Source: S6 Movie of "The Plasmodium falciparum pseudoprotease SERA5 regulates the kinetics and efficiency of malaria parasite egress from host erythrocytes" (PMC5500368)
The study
The authors conditionally delete the gene for SERA5, an abundant protein of the vacuole in which the parasite grows inside a human red blood cell, and test what it does when daughter parasites (merozoites) leave the cell.

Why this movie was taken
It tests the host cell membrane in parasites lacking SERA5. Clone floxSERA5-3B6 was treated with rapamycin at ring stage to delete SERA5, grown to schizonts (merozoite-filled infected cells), held just before exit for 4 h with the reversible PKG inhibitor compound 2, then washed into medium with the cysteine protease inhibitor E64 and Alexa Fluor 488-phalloidin. Phalloidin (green) binds actin under the red cell membrane but cannot enter through an intact membrane. Panels are unlabelled; they appear to be DIC (left), green fluorescence (middle) and overlay (right). Images every 5 s; printed clock 0:00:00 to 0:30:00, about 30 min. Scale bar 2 µm.

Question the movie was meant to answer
Does phalloidin label the host cell, if so when and where, and how does the cell's DIC appearance change over time?

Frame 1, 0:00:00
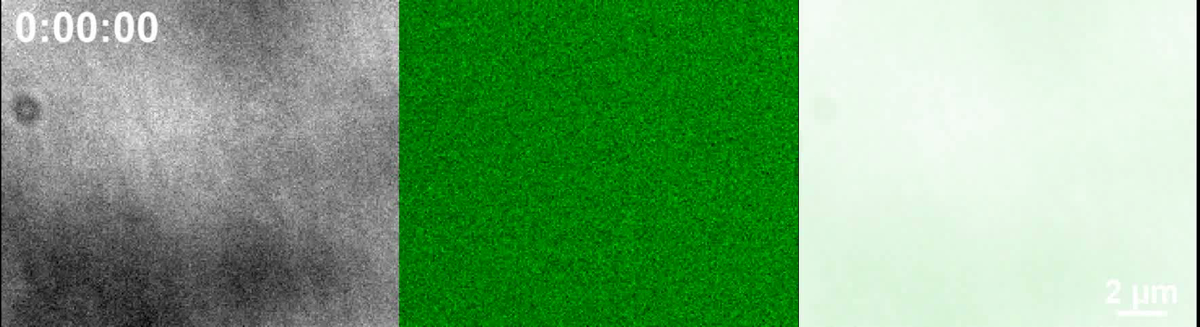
The system is a human red blood cell packed with *Plasmodium falciparum* merozoites, which lie inside a parasitophorous vacuole. Two barriers hold them: the vacuole membrane and the red cell membrane, which is braced from within by a spectrin network tied together by short actin filaments. In other work, the parasite kinase PKG triggers release of the protease SUB1 into the vacuole, where it cleaves SERA5, SERA6 and merozoite surface proteins. The vacuole membrane then breaks, the red cell membrane becomes leaky, and finally that membrane bursts. E64 blocks this last step, so merozoites normally stay trapped in a permeable red cell sac.

Washing out compound 2 lets PKG act again, now without SERA5. The experiment asks whether the host membrane still becomes leaky, and whether it holds: phalloidin in the medium can reach the cytoskeletal actin only after the membrane has been breached.

No schizont can be recognised yet, because the DIC view is blurred and probably out of focus. Phalloidin shows only an even, grainy background, with no rim or patch of bound actin. That fits a still-sealed host cell, but without a focused cell it cannot establish that the membrane is intact.

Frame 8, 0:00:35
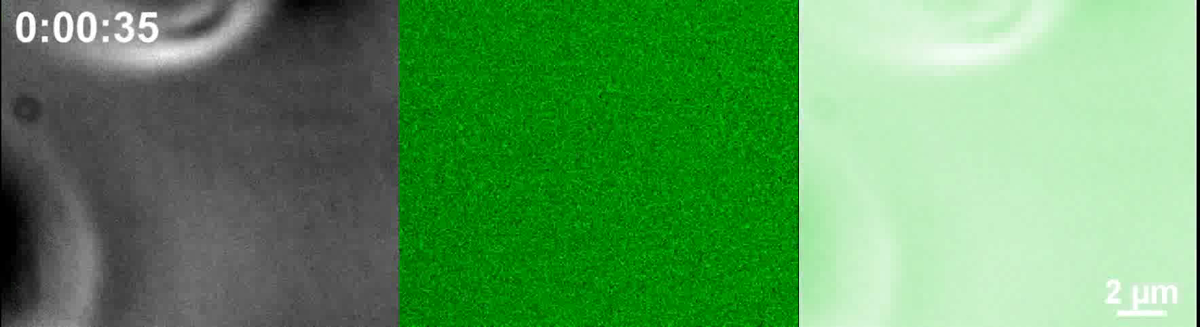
Two cells are now recognisable at the edges of the field, but no step of egress can be seen in either. Their broad, ringed outlines sharpen and draw inward within seconds as focus improves, so this should not be read as cells shrinking or rounding up. It also supports the earlier view that the first blur was defocus.

The smooth, concentric curves are what defocus makes of any red cell border, so they do not tell a swollen schizont from an uninfected cell. Neither cell is fully in view and no merozoites can be made out, so infection cannot be judged.

Phalloidin still gives only an even background, with no arc of bound actin along either visible border. This is what sealed red cell membranes would give, with the dye kept away from the actin beneath them. The evidence is somewhat better than before because there are now borders to check, but a weak, thin rim could still be lost in the noise or by imperfect focus. Whether PKG has already restarted SUB1 release cannot be judged from these signals.

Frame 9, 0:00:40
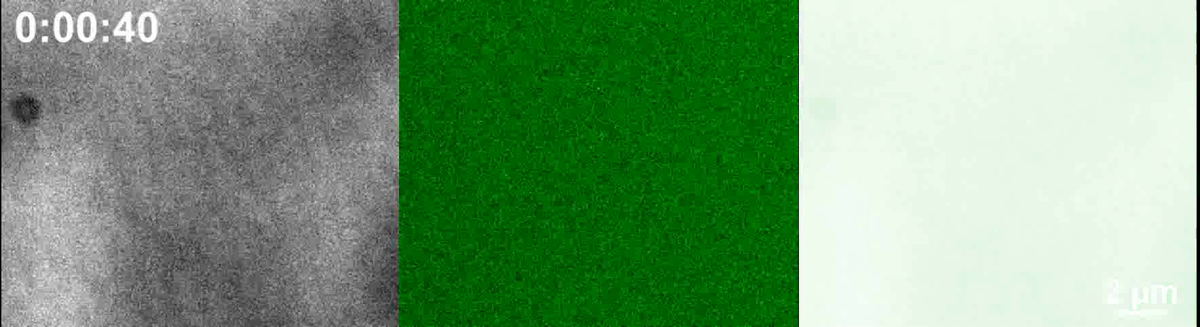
No step of egress can be read from this interval, because both cells' borders vanish together within 5 s. Bursting is an unlikely cause: two separate cells would have to rupture in the same few seconds, and no scattered merozoites, collapsed membrane or remnant is left where either cell stood. A shift in focus or field explains the loss better, since the whole DIC view turns grainy and featureless at once.

The phalloidin background also dims evenly, with no rim or patch of bound actin. Uptake into a leaky cell would instead concentrate dye along the membrane skeleton, so this field-wide drop says nothing about permeability. With no border left to check, the absence of a rim no longer counts as evidence for sealed membranes, and whether these two cells are schizonts remains untested. Whether SUB1 has been released without SERA5 present is still unknown.

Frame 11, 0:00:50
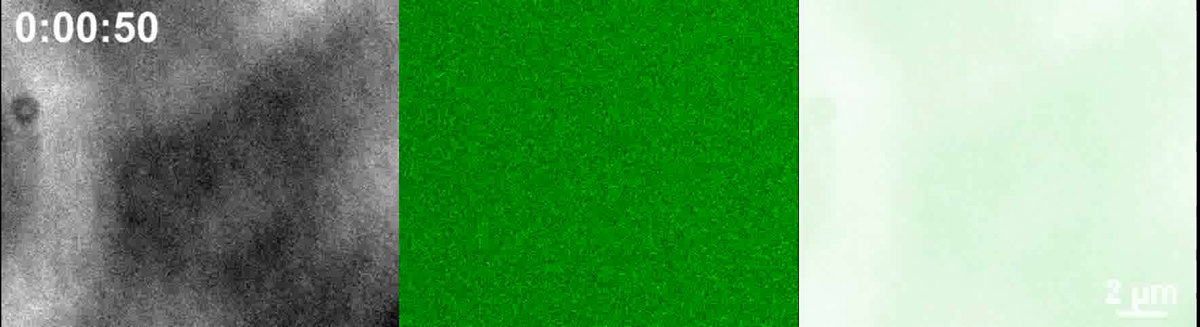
No egress step is visible here, but two cells come briefly into sharp focus at 0:00:45, with strong DIC relief, before the view blurs again by 0:00:50. Cells that had burst could not re-form their borders, so if these are the same two cells, this strengthens the view that their earlier disappearance came from focus or field shifts.

At that moment neither cell shows a phalloidin rim, as expected if the membranes are sealed and the actin beneath them is out of the dye's reach. Both cells are cut off by the field edge, and weak labelling could be lost in noise. The evenly brighter background by 0:00:50 is not uptake.

What kind of cells these are remains open: the lower cell has an uneven border and a hollowed relief, which could belong to a schizont or equally to an uninfected red cell. Without visible merozoites, the missing rim cannot yet be credited to SERA5-lacking parasites.

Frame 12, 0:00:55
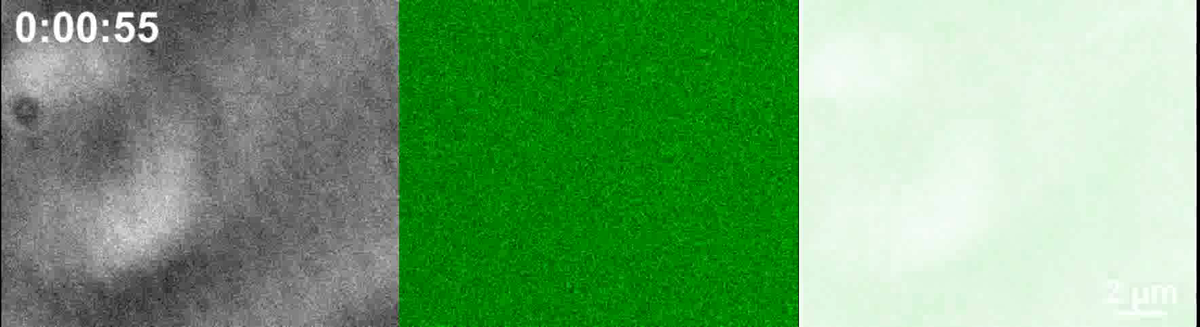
No step of egress can be identified in these 5 s. A cell has probably drifted or been refocused partway into view: a soft, curved band a few micrometres long appears in DIC, about the scale of one side of a red cell. It has no sharp border and no visible merozoites inside, so it could belong to a schizont, an uninfected red cell or a neighbour above or below the focal plane. It should not be read as a membrane swelling, curling or opening.

Phalloidin gives no matching arc, only the same even background, so no accessible actin is detected along this band; its pale counterpart in the overlay comes from DIC. Because the membrane itself is out of focus, a thin labelled rim could be missed, and this adds little evidence that the host cell is sealed. Whether parasites lacking SERA5 have begun to make their host membrane leaky remains unknown.

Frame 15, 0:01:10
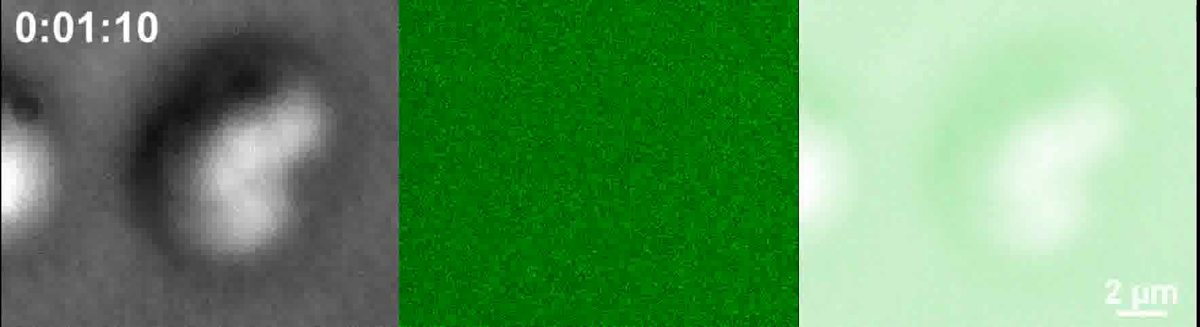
A nearly whole cell has come into view with a neighbour at the field edge, but neither shows a recognisable step of egress. The cell fades out by 0:01:00, returns as a broad, faint ring and by 0:01:10 tightens into strong relief. Refocusing explains this better than contraction, and the soft band at 0:00:55 was probably part of this cell or its neighbour.

The cell spans roughly 8 µm, about red cell size, and holds a raised, lobed mass. This could be clustered merozoites in a schizont, but no individual parasites are resolved, and an indented red cell could give similar relief.

Phalloidin stays at an even background with no rim; the darker crescent in the overlay follows the DIC shadow, so it is not bound actin. With most of the outline available to check, this is the best evidence yet that the dye has not reached the cytoskeleton, although the cell is still soft in focus and a weak rim could be missed. If this is a SERA5-lacking schizont, it has probably not yet become leaky.

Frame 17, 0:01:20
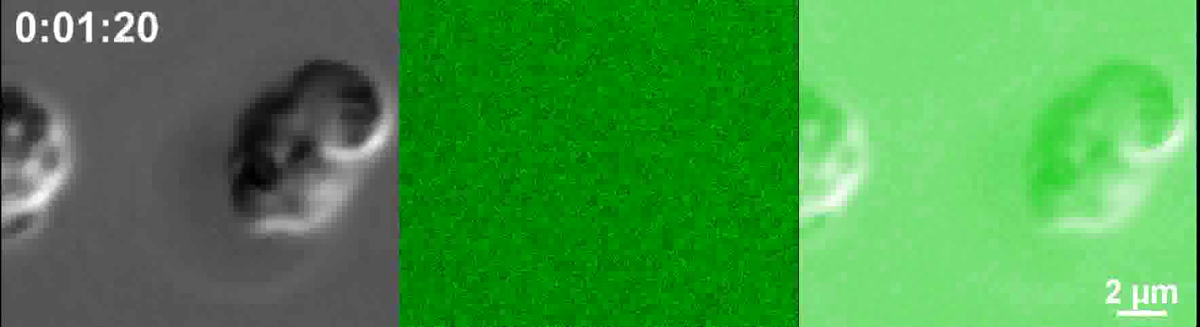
The cells are now sharp enough to be recognised as probable schizonts, but neither is visibly advancing through egress. The central cell resolves into a lumpy body with a rounded lobe at one end, and its neighbour shows a rounded outline filled with small bumps. That texture fits packed merozoites, and the dark central spot may be haemozoin, the pigment left from haemoglobin digestion, though single parasites cannot be counted. The lobe could be parasite-free host cytoplasm or an adjoining red cell. Because both cells sharpen and shift the same way, the change reflects focus and drift, not shrinkage or blebbing. The roughly 8 µm round outline at 0:01:10 was enlarged by blur: the focused body is elongated and narrower.

Phalloidin shows no rim on either cell, even with the borders in focus. This is the strongest evidence so far that these probably SERA5-lacking schizonts still exclude the dye, and it gives a pre-leak baseline. It does not show whether the vacuole membrane has already broken inside.

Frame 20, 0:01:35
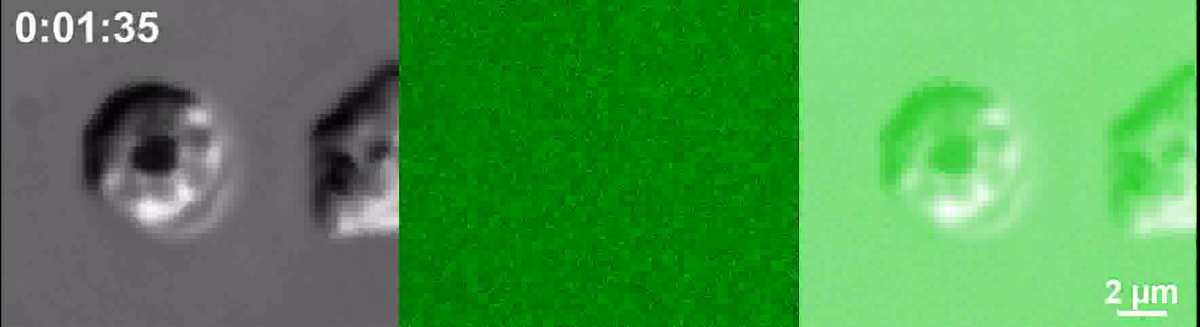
The formerly cut-off cell is now a convincing schizont still holding its merozoites, with no visible step of egress. Small bumps, probably merozoites, surround a compact dark centre about 1.5-2 µm across, most likely haemozoin in the residual body. This is clearer evidence of infection than before.

A faint outer arc follows one side of the packed mass, already visible at 0:01:20. It may be host membrane over a thin layer of red cell cytoplasm, so it does not show that the vacuole has just broken. The rounder outline at 0:01:35 should not yet be called pre-egress rounding: this cell also moves several micrometres closer to its neighbour, so it is probably drifting and rolling in the medium as focus changes.

Phalloidin still marks no rim, now checked around a whole, sharply focused schizont. Its host membrane probably remains closed to the dye, although weak labelling could be lost in noise.

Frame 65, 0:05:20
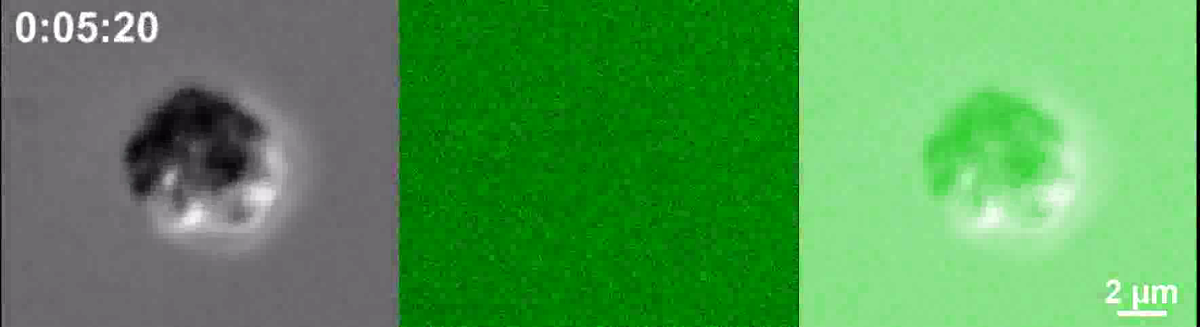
The schizont is still holding its merozoites together. It has probably settled: after a last shift at 0:01:40 it stays within about half a micrometre while other cells drift past, so later changes can be compared more safely.

The haemozoin moves from the centre toward one side abruptly, between 0:01:35 and 0:01:40, as the whole cell shifts, so the cell probably rolled; it then keeps its place among the parasites. A brief lobed look at 0:02:25 comes and goes with a focus change. From about 0:03:30 the merozoite mass again looks more lobed, and one border becomes scalloped. Loosening or rupture of the vacuole membrane could let merozoites press outward like this, but tilt and focus could too: by 0:05:20 the pigment is also blurred. Vacuole breakdown without SERA5 is therefore possible, not shown.

The thin outer arc persists to about 0:04:40, which supports host membrane and residual cytoplasm around the parasites, then softens into a halo as focus changes. Phalloidin still marks no rim, so there is no detectable access to host actin more than five minutes into the recording, and no sign of rupture.

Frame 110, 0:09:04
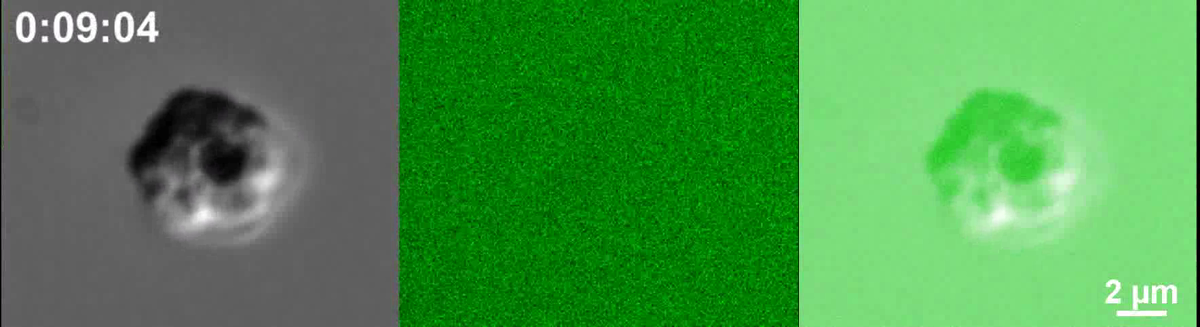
The schizont seems to be waiting: its merozoites stay packed and its host membrane still keeps out phalloidin. Haemozoin is a compact, sharp body again by 0:06:00 and then barely moves, so its blurring at 0:05:20 was due to focus. Small merozoite-sized bumps around it also largely hold their places for three minutes.

That stillness weakens the earlier suggestion of vacuole breakdown. The angular, lobed outline persists in better focus and is probably real, but it does not progress. In other work, vacuole rupture lets merozoites loosen and spread into the host cell. Here a thin outer arc returns, still separated from the parasite mass along one side, as expected if the vacuole membrane still confines the merozoites. An early rupture with little movement cannot be excluded, because that membrane is unlabelled.

Phalloidin marks no rim by 0:09:04, so no host leakiness is detected. Whether PKG has restarted SUB1 release remains unknown.

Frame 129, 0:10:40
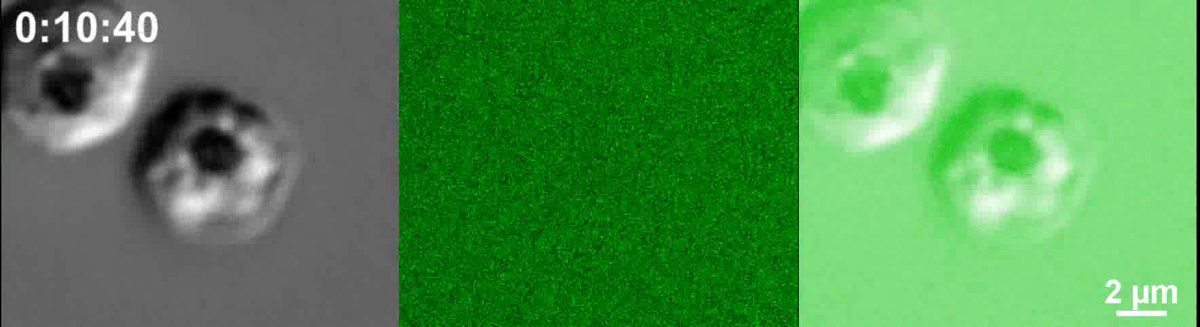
The schizont is still waiting, with its merozoites packed around the haemozoin and its host membrane closed to detectable phalloidin. Between 0:09:20 and 0:10:25 the pigment, the surrounding bumps and the thin outer arc hardly move. Without flow or loosening inside the cell, the merozoites are probably still confined by the vacuole membrane. The small change in texture just before this is more likely focus or a slight tilt.

By 0:10:40 the cell looks a little rounder and its angular side is softer. Schizonts are known to round up as egress approaches, but a second cell drifts in during the same 15 s and the detail blurs slightly, so movement or focus could explain this. It needs to persist before it counts as a step.

The newcomer has a compact dark pigment mass and is probably another schizont, with a smooth border. Phalloidin marks no rim on either cell, so more than ten minutes into the recording neither shows detectable leakiness. This delay alone cannot be blamed on SERA5 loss, since there is no control cell here.

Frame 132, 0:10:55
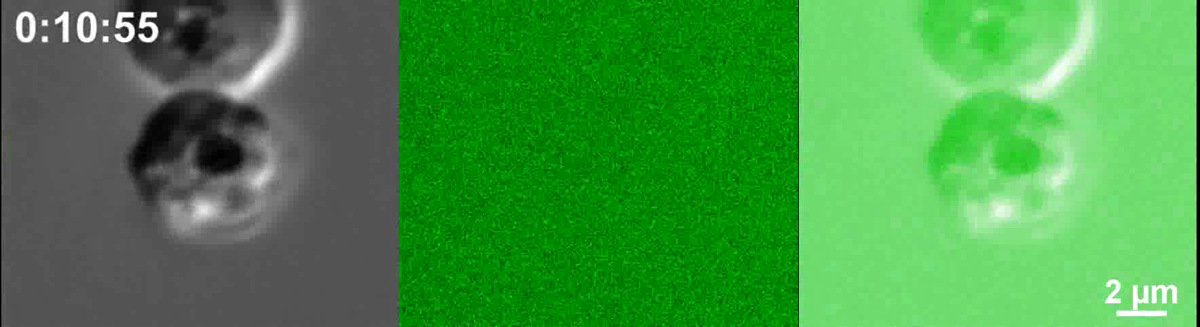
The main schizont is still waiting: another cell bumps into it and rolls around it, yet it stays anchored with its merozoites packed. The newcomer moves several micrometres in 15 s while the schizont barely shifts, so it is probably carried by flow in the medium.

The schizont's facing side looks straighter at 0:10:50 and curved again by 0:10:55. This could be brief pressing or simply overlap of the two cells, and is not evidence of an egress step. The angular corner away from the contact is again distinct, so the rounding suggested at 0:10:40 did not persist. Haemozoin looks slightly more oval, probably from a small tilt or focus change.

The newcomer is now less certainly a schizont. Its irregular pigment supports infection, but its smooth interior shows no clear merozoites; it could be a younger parasite or lie at another focal depth. Its bright border appears in DIC only. Phalloidin marks no rim on either cell, so neither shows detectable leakiness, even after contact.

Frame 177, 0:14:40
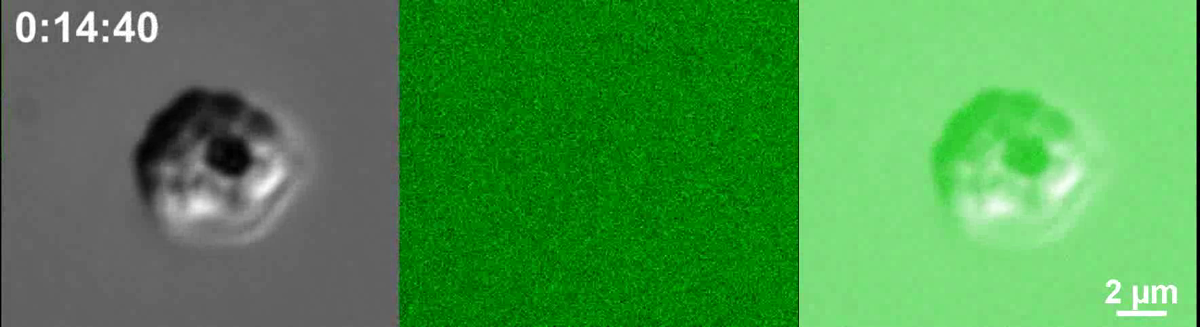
The schizont is still holding its merozoites, and contact with the other cell has not pushed it into egress: the neighbour rolls around it, is at the field edge by 0:11:30 and gone by 0:11:55, while the schizont stays anchored. Its haemozoin remains more oval than before the contact and lies about 0.4 µm from its earlier place, so the cell was probably left slightly tilted. Haemozoin and the bumps around it then keep nearly the same places for over two minutes, so the merozoites are probably still confined together.

The one gradual change is at the margin. From about 0:12:50 the outer arc becomes more distinct from the parasite mass, and by 0:14:40 it bends into a blunt corner. A similar corner was present from 0:09:20 until the collision, so this is probably the same host membrane, draped over a thin layer of red cell cytoplasm, coming back into view as tilt or focus recovers, rather than a new slackening or lifting. The angular outline also gives no sign of the rounding known to precede egress.

Phalloidin still marks no rim, including along this clearer arc, so nearly 15 minutes in, the host membrane shows no detectable leak.

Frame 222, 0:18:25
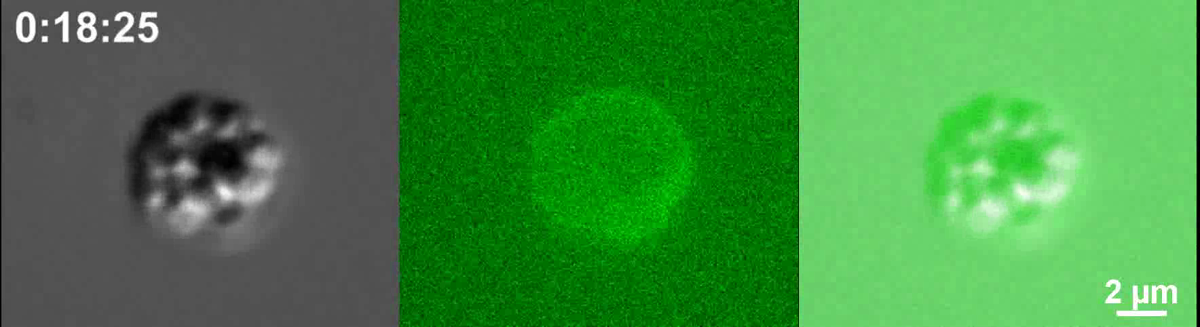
The schizont has begun egress, and its host membrane has become leaky without SERA5. It is unchanged until 0:15:45, when the gap between host membrane and parasites starts to deepen; at 0:15:50 the angular margin is suddenly rounded, and by 0:16:00-0:16:05 the merozoites stand out one by one. In other work, such sudden visibility marks rupture of the vacuole membrane (PMC8167364), so that membrane has probably broken. It is unlabelled here, though, and loss of haemoglobin around the parasites could also sharpen their contrast.

The outer arc loses half its DIC contrast by 0:15:50 and nearly all of it by 0:16:00, probably because haemoglobin is escaping. Phalloidin first rises above background at about 0:16:00, only 10-15 s after the margin rounds, is visible around the cell by 0:16:30, forms a clear rim by about 0:17:00 and keeps strengthening to 0:18:25. This fast contrast loss and slower labelling fit a sudden breach followed by dye entering and binding actin under the red cell membrane. The rim encloses the merozoites and is brightest beside the former cytoplasm-filled margin; signal across the cell could be membrane above and below focus, or dye inside.

The rim stays closed and no merozoites leave, as expected with E64 blocking final rupture. SERA5 is therefore not essential for leakiness in this cell, provided its gene was deleted; any effect on timing needs a control.

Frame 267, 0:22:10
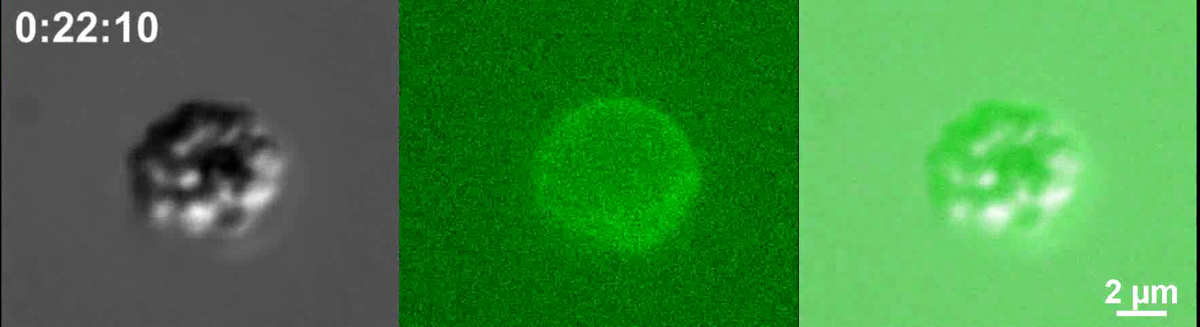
The schizont is now held at the leaky-but-unburst stage: its merozoites stand out individually but are still trapped inside a permeable red cell sac. The phalloidin rim stays closed for nearly four minutes and keeps the same size and near-circular outline, about 6.5 µm across, with no gap, curling or escaping parasite. This is what E64 should produce if it blocks the cysteine protease step that dismantles the host cytoskeleton.

Labelling remains strong relative to the medium and rises only slightly, so most of the accessible actin was probably labelled within the first two to three minutes; dips in brightness, as at 0:20:55, affect the whole field and are not loss of bound dye. On the side of the former cytoplasm-filled margin, the labelled membrane lies beyond the parasite mass, where DIC shows only a ghost-like edge. That supports haemoglobin loss.

The merozoites on one side rearrange between 0:19:00 and 0:20:20, while the haemozoin and the parasites opposite keep their places. A change this local is probably real movement, as expected once the vacuole membrane has broken, although slight tilt could contribute. It is modest, so the parasites need not be fully free of one another.

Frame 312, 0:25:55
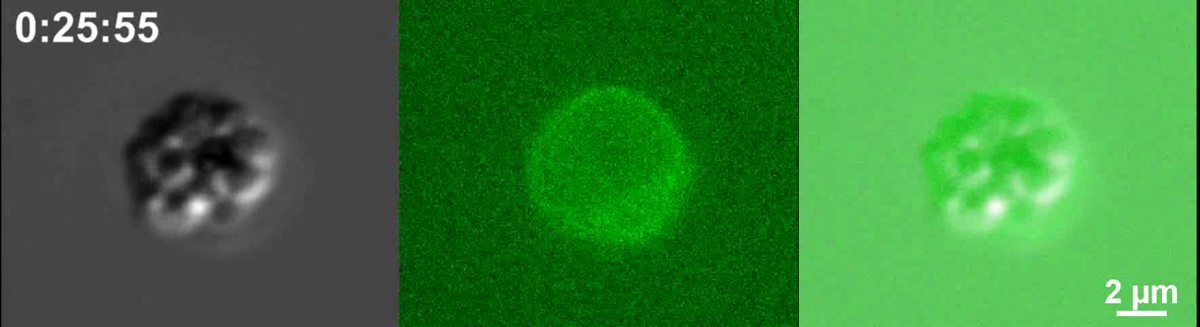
The schizont stays arrested between leakiness and rupture: almost ten minutes after phalloidin was first detectable, its host membrane still forms a closed sac, about 6.5 µm across, and every visible merozoite remains inside. Such a long hold strengthens the case that E64 is blocking the final cytoskeletal breakdown, although no untreated cell is shown.

Phalloidin's rim looks crisper from 0:24:00, with a broader labelled crescent over the parasite-free margin and a dimmer area over the merozoites. Rim contrast against the medium steps up at this time and then levels off. A slow binding process would not be expected to jump, so better focus on the membrane is likelier than further uptake. The crescent is brighter than the medium, so it probably reflects dye bound to membrane skeleton that slopes through the focal depth, rather than only free dye filling the sac. Haemozoin and packed parasites may dim the signal behind them.

The merozoite pattern changes abruptly at about 0:23:45, then largely holds. The DIC background darkens and the labelled sac shifts by about 0.4 µm at around the same time, so focus or tilt could explain this; it does not show merozoites moving themselves.

